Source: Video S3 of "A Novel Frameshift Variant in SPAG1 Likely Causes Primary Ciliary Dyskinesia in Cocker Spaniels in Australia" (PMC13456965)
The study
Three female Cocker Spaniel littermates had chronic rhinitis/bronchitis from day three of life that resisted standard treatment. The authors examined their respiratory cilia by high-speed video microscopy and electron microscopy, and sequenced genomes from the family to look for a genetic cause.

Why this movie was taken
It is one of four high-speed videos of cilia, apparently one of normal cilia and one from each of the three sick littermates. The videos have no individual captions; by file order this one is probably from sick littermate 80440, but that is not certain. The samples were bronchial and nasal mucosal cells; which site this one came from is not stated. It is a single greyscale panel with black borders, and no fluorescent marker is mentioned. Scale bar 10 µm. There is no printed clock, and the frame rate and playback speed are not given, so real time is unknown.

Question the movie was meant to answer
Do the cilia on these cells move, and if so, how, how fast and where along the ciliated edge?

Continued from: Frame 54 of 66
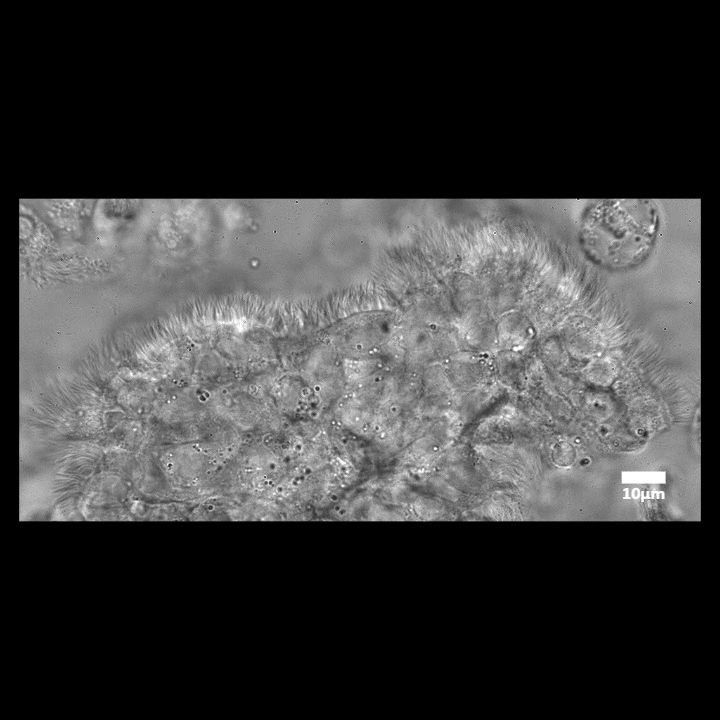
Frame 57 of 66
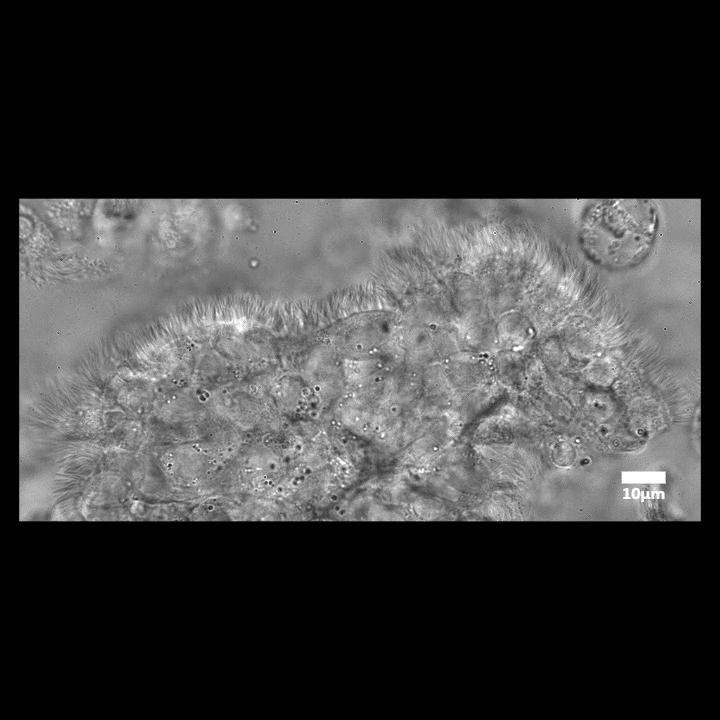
The cilia made no visible stroke over these three frame steps. Shafts along the left shoulder keep their tilt, spacing and tip position, so the axonemes still show little or no bending. The neighbouring fragment reaches the end of its swing and starts back, with the particle between the fragments doing the same, each by only 0.1–0.2 µm, while the granules in the sheet stay in place.

More frames of the same stillness cannot show why the motors are idle. In other work, one test is to let airway cells grow new cilia in culture: dysfunction caused by infection or sampling is usually reduced, whereas an inherited defect returns with the new cilia [PMC3934921]. Another is to strip the ciliary membrane and supply ATP directly, which can restart axonemes that have working motors and lack only fuel. Neither is shown here, so inherited and acquired arrest both remain possible, as does very slow or intermittent beating.

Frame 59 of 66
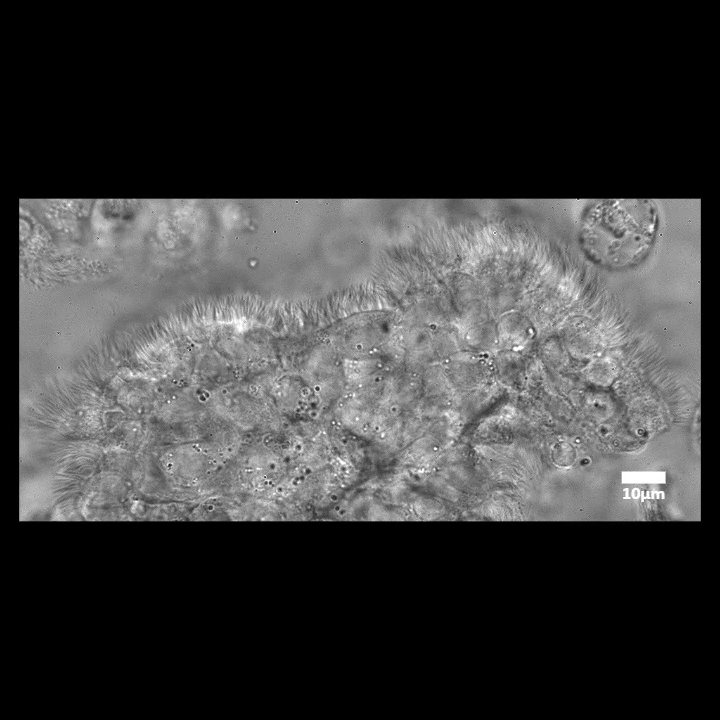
The cilia of the main sheet made no visible stroke over these two frame steps: shafts along the left shoulder keep their tilt, spacing and tip position. The loose material, by contrast, swings fast. The neighbouring fragment moves about half a micrometre away from the free cell, and the fluid particle and the loose piece beyond the far end of the sheet move the same way. The fragment's cilia are carried without bending, so the axonemes still show little or no bending.

This still but full-length fringe separates building a cilium from beating it. In other work, cilia are assembled by intraflagellar transport, in which kinesin-2 and dynein-2 carry parts along the shaft, whereas bending depends on different dyneins fixed to the outer doublets. The transport was probably adequate in these cells, so any inherited fault more likely affects the beating machinery than ciliary growth. An acquired arrest would also leave length intact, and very slow or intermittent beating is still not excluded.

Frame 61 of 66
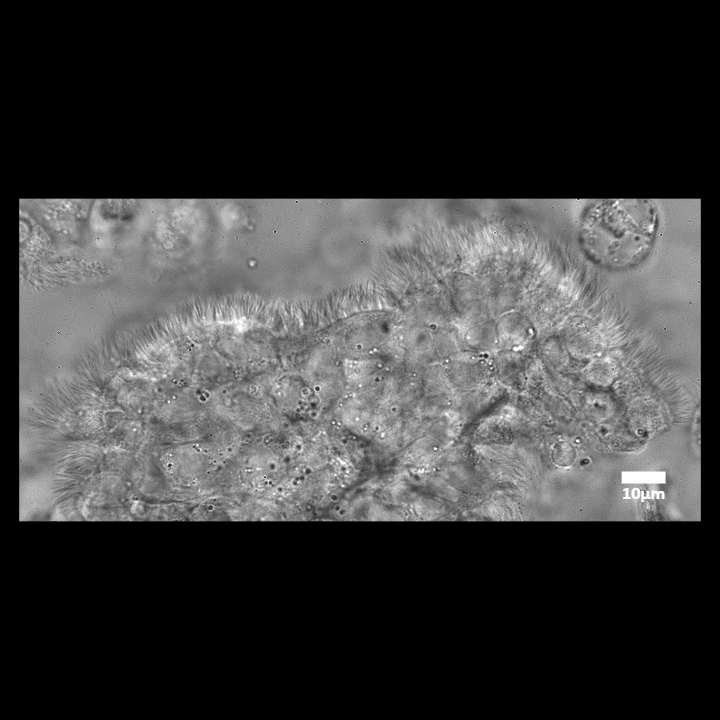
The cilia made no visible stroke over these two frame steps: shafts along the left shoulder keep their tilt, spacing and tip position, so the axonemes still show little or no bending. The neighbouring fragment moves a further 0.4 µm in the same direction and the fluid particle about 0.2 µm. This brings the fragment to the end of the largest swing so far, about 1 µm since around frame 55, with its cilia still in the same pose on the moving piece.

The fringe also argues against a simple mechanical block. Thick mucus can load cilia and slow them, and often mats their tips into clumps. Here many in-focus shafts stand apart with separate tips, and no obvious plug of mucus covers them. The particle's free rocking also shows that at least the fluid around it is not a stiff gel. The cilia therefore seem free to move but are producing too little bending to do so, which points to the axoneme or its energy supply rather than to outside load. A thin, transparent gel around the shafts could escape notice, however, and inherited arrest, acquired arrest and very slow or intermittent beating all remain possible.

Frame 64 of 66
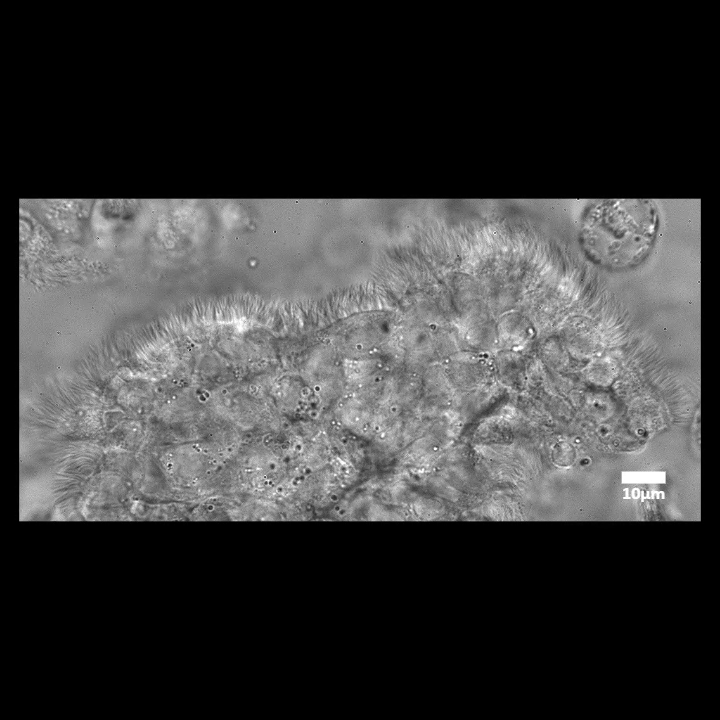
The cilia made no visible stroke over these three frame steps. Shafts along the left shoulder keep their tilt, spacing and tip position, so the axonemes still show little or no bending. The rocking reverses: the neighbouring fragment swings about 0.4 µm toward the free cell and the fluid particle about 0.2 µm with it, while the fragment's cilia keep their pose.

If the arrest is inherited, it may reach beyond the airway. In other work, motile cilia at the embryonic node use many of the same dynein and assembly proteins, and their flow sets left from right, so about half of people with primary ciliary dyskinesia have a laterality defect [PMC11171568]. Cilia with only central-pair or radial-spoke faults usually spare this, because nodal cilia mostly lack a central pair. Organ position in these littermates could therefore help narrow the fault, but this movie cannot show it. Acquired arrest and very slow or intermittent beating remain possible.

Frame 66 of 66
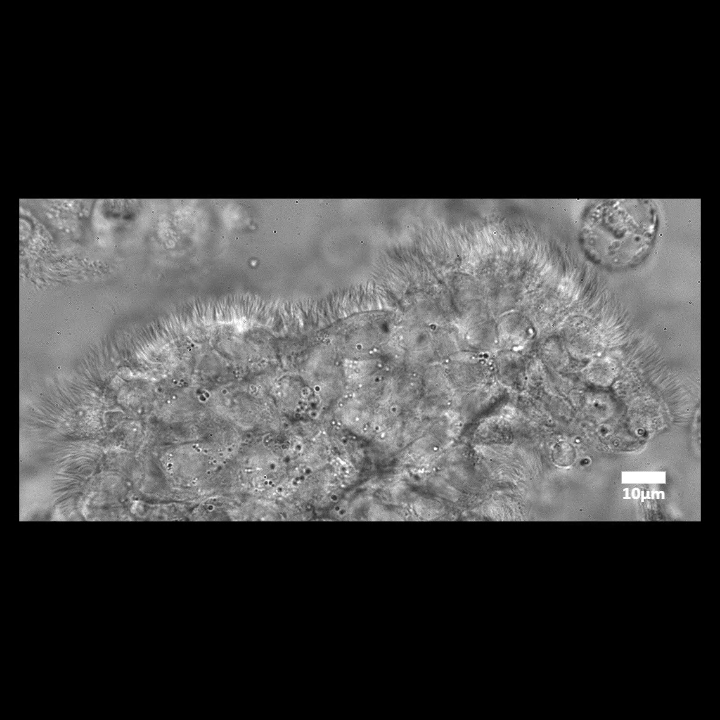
The cilia end the movie as they began it, with no visible stroke. Through the last two steps, shafts along the left shoulder keep their tilt, spacing and tip position. The neighbouring fragment moves another 0.2 µm toward the free cell, and the fluid particle goes with it. After some five to-and-fro swings the fragment lies only about 0.1 µm from where it started, with its cilia in the same pose, so the rocking is passive and carries nothing along.

The movie's answer is therefore that no beating is seen anywhere the ciliated edge can be judged, leaving no beat pattern or frequency to measure. The cells have built a full-length fringe, but its axonemes produce little or no visible bending. A shared loss of dynein-driven sliding is my best guess, with ATP loss or cell death as the main alternatives.

The same stillness in fresh samples from all three littermates, with missing dynein arms on electron microscopy, would favour an inherited fault. Because the frame rate is unknown, very slow or intermittent beating cannot be excluded.

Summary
Airway multiciliated cells clear mucus when axonemal dyneins use ATP to slide neighbouring microtubule doublets, and the axoneme's links turn that sliding into a beat. Here a sheet of canine airway epithelium carries a dense fringe of near-normal-length cilia (about 5–7 µm), so the cells have built the organelles. From frame 1 to frame 66 these cilia make no visible stroke: tips on the left shoulder stay in place to within less than 0.1 µm, and no wave travels along the edge. The only clear motion is in loose material. A neighbouring ciliated fragment, a fluid particle and a loose piece about 150 µm away rock to and fro nearly together throughout, about once every 10–16 frames; the fragment's largest swing, around frames 55–61, is about 1 µm. It returns almost to its start, and its cilia keep their pose on the moving piece, so the rocking is probably passive, from vibration or sloshing fluid. The free rounded cell barely shifts and does not visibly turn, and no directed flow is evident. Widespread loss of dynein-driven sliding would explain this, but so would ATP loss or cell death. Real time is unknown.

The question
No: I saw no ciliary beating anywhere the edge could be judged, on the main sheet or the neighbouring fragment. There is therefore no stroke pattern, wave or frequency to measure, and no actively beating region to locate. Frames 1, 18, 36, 57 and 66 show this best, because the same shafts keep the same pose across the whole movie. In the study's one clearly beating video (Data S1, presumably the normal one), the fringe's pattern changes within about six frames and recurs roughly every 55–75. If the frame rates match, this movie spans only about one normal beat, yet that is long enough for normal bending to show. The movie answers the question partly: it clearly shows no visible beating in the frames, but the unknown frame rate and duration leave very slow or intermittent beating possible. Out-of-focus cilia are harder to judge. The movie does not show why the cilia are still, nor confirm which dog they came from.

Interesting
1. The cilia are dense, near-normal in length and mostly straight, with many separate tips. Assembly was probably adequate, so a defect would lie in force production rather than growth. Confidence is moderate. Electron microscopy or antibodies to dynein arms could test this; supplying ATP to membrane-stripped cilia would show whether the motors still work.

2. Granules inside the sheet and in the free cell also keep their arrangement. This could reflect a very short recording, dense cytoplasm, or cold or dying cells, which would stop cilia without an inherited fault. I am unsure which. A longer timed recording of warm cells, with viability dye and ATP measurement, would help; cilia regrown in culture would show whether the arrest persists.

3. Loose pieces rock together without their cilia bending, and could be mistaken for slow or weak beating. Confidence that the rocking is real is high; that it comes from vibration or fluid sloshing is moderate, supported by its reach across the field and a period several times shorter than the beat in Data S1, if frame rates match. Tracking added beads far from any cilia, or in a cell-free chamber on the same stage, could test it.

